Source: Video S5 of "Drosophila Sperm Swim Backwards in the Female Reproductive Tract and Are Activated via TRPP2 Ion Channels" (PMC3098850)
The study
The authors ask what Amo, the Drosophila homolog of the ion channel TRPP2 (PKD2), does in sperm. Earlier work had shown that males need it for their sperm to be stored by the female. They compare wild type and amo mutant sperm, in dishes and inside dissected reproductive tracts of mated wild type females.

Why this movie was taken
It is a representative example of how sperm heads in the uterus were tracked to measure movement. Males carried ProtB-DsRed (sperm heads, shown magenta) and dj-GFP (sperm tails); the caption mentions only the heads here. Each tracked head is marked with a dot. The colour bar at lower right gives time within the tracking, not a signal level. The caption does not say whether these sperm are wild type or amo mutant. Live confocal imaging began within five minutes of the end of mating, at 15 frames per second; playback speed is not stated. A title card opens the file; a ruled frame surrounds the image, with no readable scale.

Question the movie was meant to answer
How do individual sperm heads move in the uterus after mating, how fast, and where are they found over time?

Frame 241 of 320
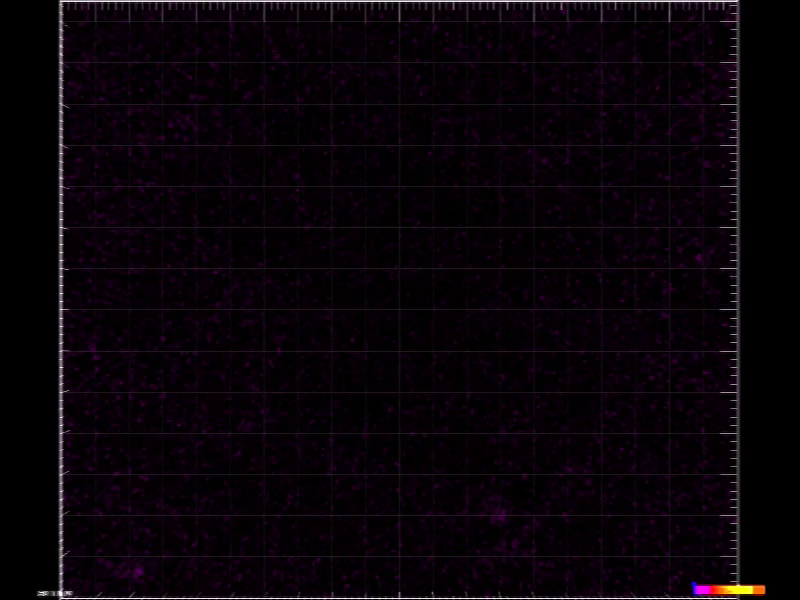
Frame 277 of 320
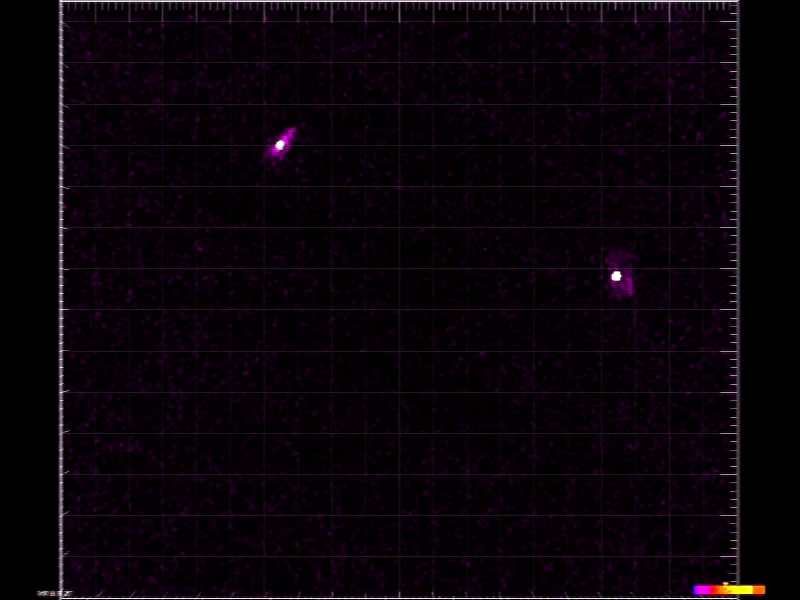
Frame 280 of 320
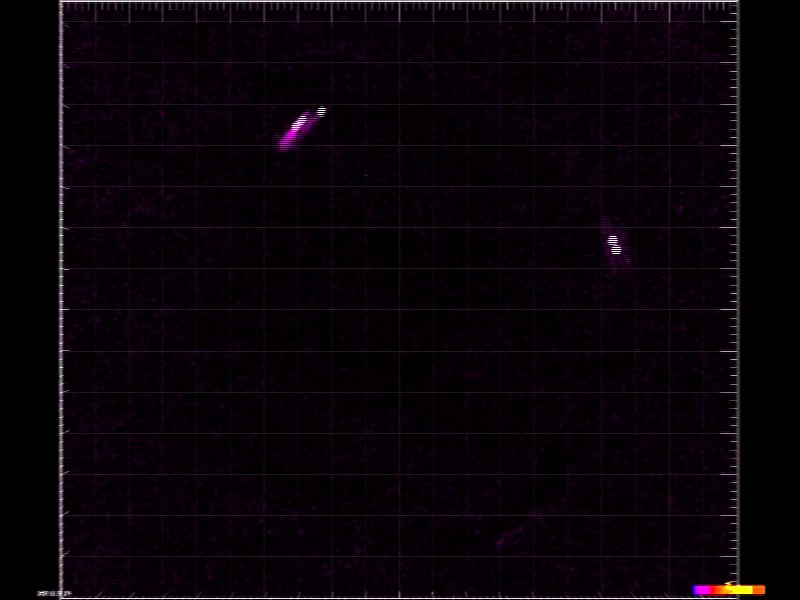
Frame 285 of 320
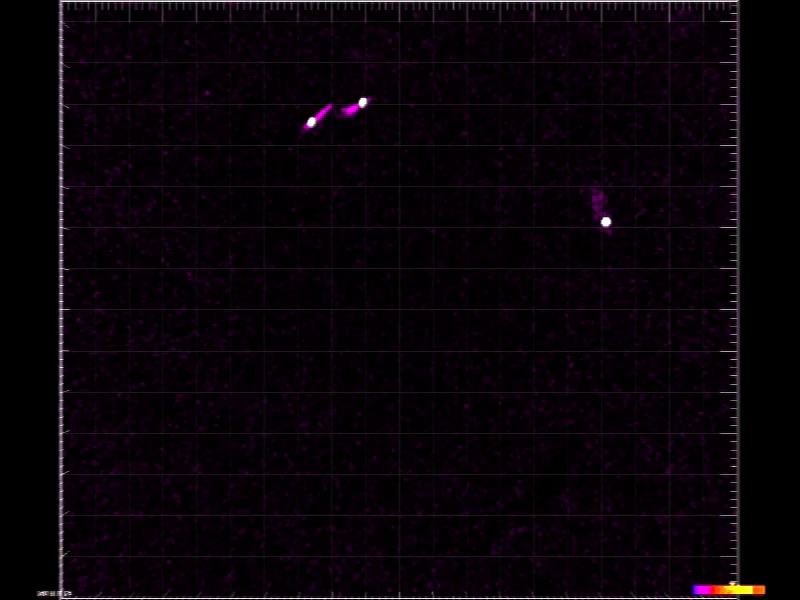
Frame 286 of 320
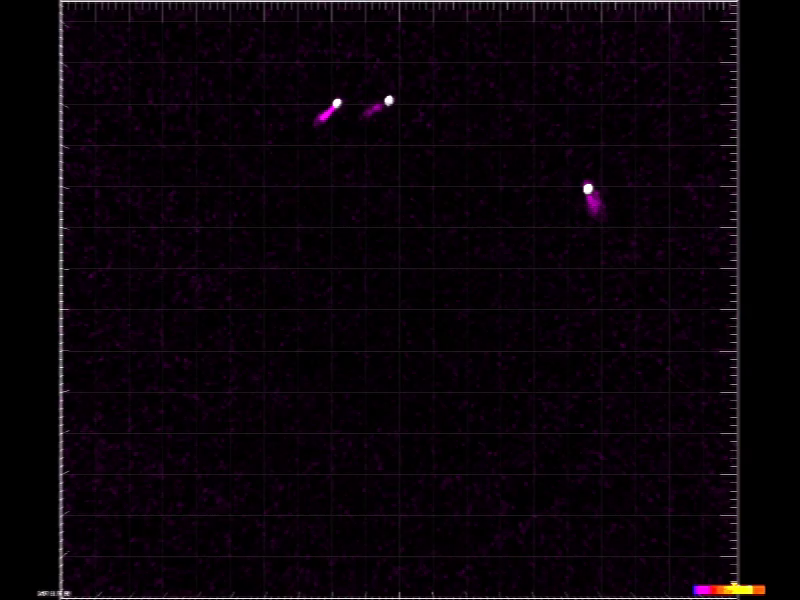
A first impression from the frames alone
All three sperm follow one shared curved lane in both directions around a head-free centre. Overlaying the head positions gives something the notes do not describe. The first sperm climbs a smooth arc and turns over its top, and the file pair comes along the top from the other side. After they pass, the leader roughly retraces the first sperm's incoming curve in reverse (frames 305-313). The first sperm roughly retraces the pair's incoming route. Judged by eye from the contact sheets, most positions fit one broad arc about six head lengths in radius, opposing tracks lie within about one head length of each other, and no head is tracked through the middle. Inference: the heads are guided by a curved structure, such as a coiled bundle of aligned unlabelled tails or the curved lumen wall, and sperm of both polarities slide along it. This two-way traffic in a shared bundle would differ from free swimming and from a single circulating current.

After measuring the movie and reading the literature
Three sperm share one curved lane both ways
In one recording from a mated fruit fly's reproductive tract, all three tracked sperm heads follow the same curved lane, one in one direction and two in the other; other movies show heads following the local direction of sperm tails, but did not show lanes shared in opposite directions.

Two limits come first. Video S5 shows no tails, so what guides its sperm is untested. And the one wider test of two-way lanes, in S6, found none.

Fruit fly sperm are very long and are packed by the thousand into the uterus at mating. S5 follows three heads for about 2.8 seconds. The first reader saw all three share one curved lane, in both directions, around an empty middle.

That much is seen. After removing duplicated and blended frames, 3 of 3 heads lie on one arc of about half a circle, 5.7 head lengths in radius, with a scatter of a quarter head length; no tracked head enters the middle. One runs one way, two the other. Opposing paths stay within a head length, closer than the same paths turned at random about their entry points (p=0.003 each), though the two sperm entered together. The magenta heads themselves draw the arc. Passing is inferred from continuity and brightness; one 18-degree jump during a crossing leaves some doubt.

What guides them? In S6, wild type, green tails ring dark discs with heads on the rims. Head axes match tail direction seen at other times, 13.6 degrees off against 40.5 by chance, though less well in the ring (17.2) than in the straight bundle (12.6). Displacement follows tails in 3 of 3 uterus movies, wild type S6 and S1 and mutant S2, the last two on about 50 links each; only 40-55% of steps lie within 20 degrees. This is correlation: a head also sits on its own tail. A faint streak beside the S5 arc hints at a bundle there. A wall, fold or inclusion remains possible, as does the receptacle.

Against a general rule: of 13 close pairs among 31 S6 tracks, 3 were parallel, 3 antiparallel and 7 crossing, as for random directions. Depth and seconds between passes blur this test, but it gives the claim no support. Heads also lie over the S6 discs. A current alone cannot explain S5, where opposite directions coexist.

The passages read in the paper report backward swimming, beat, speed and location. Fig. 4D plots loops and curved bands of overlapping tracks without comment, beside masses crossing at many angles. Searches found no account of this in flies. What is new is a measurement on three sperm. The green channel of this recording, with more tracks in three dimensions, would decide it.

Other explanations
1. Uterine wall, fold or round inclusion guiding sperm, tails only coating it: about 0.25. For: round dark discs in S1 and S6. Against: nothing direct; the wall is unlabelled.
2. Each head simply follows its own long tail along a curve, with three tails sharing a curved space: overlaps with 1 and the bundle; not separable here.
3. Lane in the seminal receptacle: about 0.1, overlapping. The card says only 'female reproductive tract'; the text ties Video S5 to the uterus; Fig. 4D has curved receptacle lanes.
4. Circulating fluid as sole cause: below 0.03; opposite directions coexist.
5. Chance or free swimming: about 0.05; against it, the overlap test, with its small n.
6. Tracking or blend artefact: rejected; heads themselves trace the arc.
7. Heads bounce rather than pass: about 0.05; needs simultaneous reversals and a brightness swap. C's 18-degree jump keeps it open.

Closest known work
Nearest opened: PMC3098850 (source): same material, with lanes and loops of tracks drawn in Fig. 4D but not discussed in the passages read. Left as new: the measured overlap of opposite paths of three sperm in one lane, and the measured match of heads to tail direction in S6.
PMC5765343 (opened, keyword passages): motion of uterine sperm dissected into Ringer's; no paths inside the tract there.
PMC7802972 (opened, keyword passages): mutant sperm restricted to the uterus; no path geometry there.
PMC4876399 (not opened, abstract only): bull sperm follow boundaries in channels; other species, artificial walls.
PMC5908526 (not opened, abstract only): simulated collective sperm motion.
PMC10847118 (not opened, abstract only): receptacle anatomy.
Seven searches found no paper on two-way traffic of fly sperm in tail bundles; they cover titles and abstracts of open papers only.

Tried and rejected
Blended frames as extra heads: rejected. Dark curve in the median image as a wall: not relied on; it is faint, varies in time and could be a drawn track line. S6 as proof of two-way lanes: close pairs show none (3 parallel, 3 antiparallel, 7 crossing). Direction counts in S6 bins suggested both directions in 9 of 11 bins, but each bin has 8-12 short links and includes beating jitter, so not used. Speed in micrometres not claimed: the scale is unreadable.

